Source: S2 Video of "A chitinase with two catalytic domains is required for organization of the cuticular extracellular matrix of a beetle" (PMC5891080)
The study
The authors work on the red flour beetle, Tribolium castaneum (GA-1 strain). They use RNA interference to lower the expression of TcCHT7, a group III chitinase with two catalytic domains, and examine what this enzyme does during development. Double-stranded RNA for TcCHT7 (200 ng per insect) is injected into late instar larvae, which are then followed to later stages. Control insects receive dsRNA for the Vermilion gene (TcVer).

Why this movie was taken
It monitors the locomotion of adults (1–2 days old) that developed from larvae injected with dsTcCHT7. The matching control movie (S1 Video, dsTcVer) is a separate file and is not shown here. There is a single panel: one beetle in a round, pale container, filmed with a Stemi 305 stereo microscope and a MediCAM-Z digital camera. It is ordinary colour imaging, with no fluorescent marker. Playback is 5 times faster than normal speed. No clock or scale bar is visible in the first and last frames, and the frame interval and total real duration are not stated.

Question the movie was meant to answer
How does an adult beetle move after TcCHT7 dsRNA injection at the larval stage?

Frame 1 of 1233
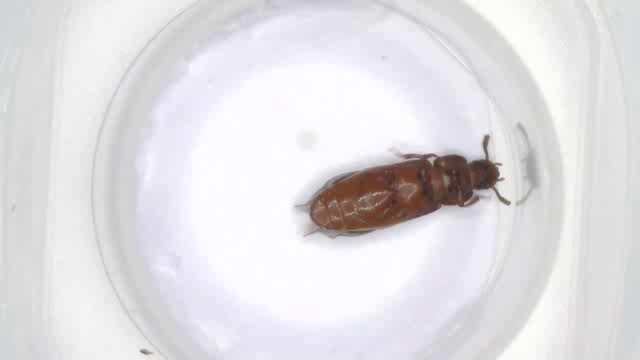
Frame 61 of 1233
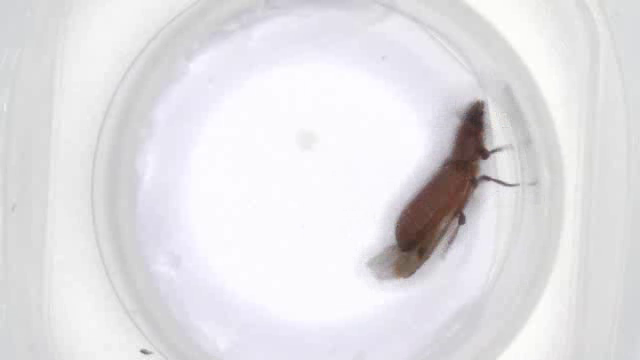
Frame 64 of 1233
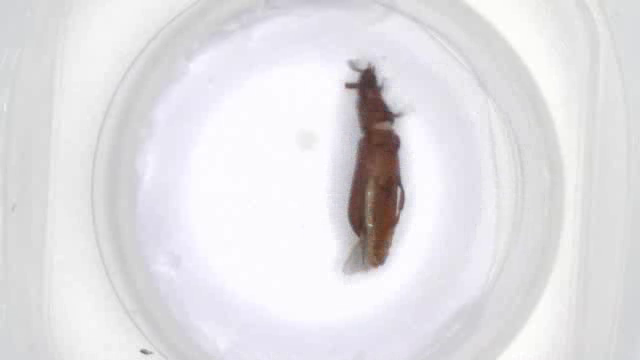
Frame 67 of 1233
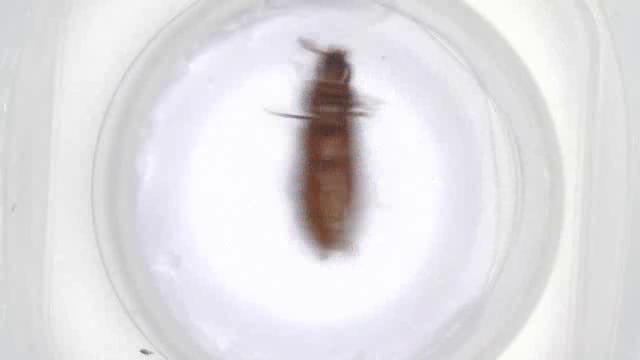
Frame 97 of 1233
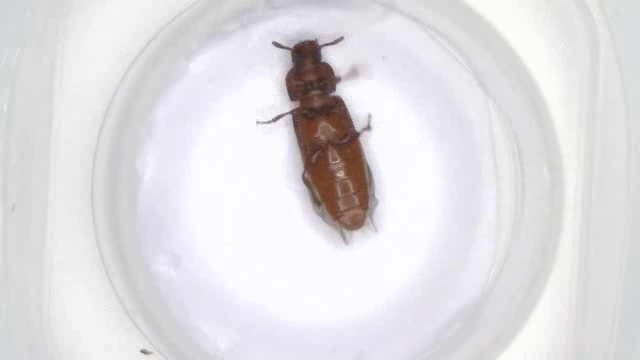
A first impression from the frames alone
Both hindwings stay outside closed elytra in every posture. Two pale wing tips project behind the abdomen whenever it lies on its back, and a fan of wing trails behind elytra that meet along the midline at 466-528. The tips keep nearly the same splay through rolls, walking and a fall, so this looks like a fixed form, not a passing wing movement. Normal Tribolium folds its hindwings under the elytra. Inference: folding lines, hinge cuticle or wing expansion may be faulty on both sides.

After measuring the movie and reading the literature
Beetle's hindwings stay out, as authors reported
In one flour beetle depleted of the chitinase TcCHT7 the hindwings stay outside the wing cases throughout the film, unlike in one control beetle, and the source paper already says and pictures this.

The cause of the wing exposure cannot be tested in these films: no folding attempt, hinge or dissected wing is shown. What can be tested is whether the wings are out, whether that lasts, and whether the control differs.

A red flour beetle normally keeps its membranous hindwings folded beneath hardened forewings, the elytra. In the one beetle filmed after TcCHT7 knockdown they are exposed throughout (1 of 1); in the one control beetle they are not (0 of 1). On its back, the knockdown beetle shows two pale tips behind the abdomen; upright, a translucent veined fan trails behind elytra that meet at the midline. Of 53 kept frames from 457 to 613, all but one blurred frame show some wing, though the picture edge hides part of it around 502-532.

Material beyond the abdominal end covers a median 3.37% of body area in 374 full-length frames, against 0.58% in 201 control frames. Tips are found on both sides in 98% of 355 frames, mostly belly-up, with separation of 0.46-0.48 body widths in seven stretches. This argues against a passing wing movement. It does not show an identical splay in every posture, because upright views could not be compared.

Some measurements went the other way. A first attempt with incomplete body masks scored the control higher. The both-sides test also fires in 39% of control frames, where the signal is a narrow central halo; and it holds in only 84% of frames 70-160 of the main movie. The aligned tail crops settle the matter: two tips in 12 of 12 main frames and none in 12 control frames.

The general interpretation is right and already published. The source paper states that the hindwings 'did not fold properly under the elytra' and shows this in Fig 3E-F beside a control. It also reports shorter elytra and hindwings, disorganised hindwing cuticle and thinner, disorganised elytral cuticle. Handling damage and young age are unlikely given that figure and the control of the same stated age, but one animal per group cannot exclude them.

Whether the wing, the elytron or both are at fault is inference. Knockdown of TcCPR27, a structural protein abundant in elytra and nearly absent from hindwings, also leaves hindwings unable to fold, so an elytral fault is plausible. The first reader's hinge and fold-line sites remain untested.

The finding is a real effect already in the source paper. The film adds only that it persists in one moving animal. A contribution to trouble in righting is possible but confounded with shorter, thinner-walled legs.

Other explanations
1. Handling pulled the wings out. For: one filmed beetle, history not shown. Against: both sides, persistent, pictured again in Fig 3E-F, control clean. About 4%.
2. Age (wings not yet stowed after eclosion). For: adults are 1-2 days old. Against: the control is stated to be the same age and is clean. About 2%; one control cannot exclude individual variation.
3. Passing wing movement. Against: near-constant belly-up separation over seven stretches and wings still out in the upright stretch. Below 1%.
4. Shadow or compression halo. A halo is present and measured in the control (0.58% of area, separation 0.11 widths) but does not make two tips or a veined fan. Below 1%.
5. Elytra too short, wings otherwise sound (a mechanism within the main account). Elytra are about 16% shorter, hindwings about 12% shorter. Wings in Fig 3E-F spread as open blades to the sides as well as behind, which short elytra alone would not obviously give. Contribution not excluded.

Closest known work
Nearest: PMC5891080 (source; passages and figures opened). Same gene, treatment and phenotype. Left as new: only that the exposure persists through one animal's movements.
PMC3343089 (passages opened): TcCPR27 knockdown in Tribolium gives short, warped elytra and hindwings unable to fold; same outward defect, different gene, a structural protein nearly absent from hindwing.
PMC3504105 (passages opened): knockdown of some CPAP genes gives abnormal elytra or hindwings; no folding claim in the passages read.
PMC12295875 (listing only, not opened): Miniature knockdown disrupts elytra and hindwings in Colorado potato beetle.

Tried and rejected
First segmentation: incomplete body masks, control scored higher; replaced. Both-sides reach threshold: fired in 39% of control frames; tip separation discriminated better. Splay in upright frames was not measured, because view and frame edge change the outline; frames were inspected one by one instead. Handling, age, movement and shadow considered and judged unlikely. Two searches gave no reason to call this new.

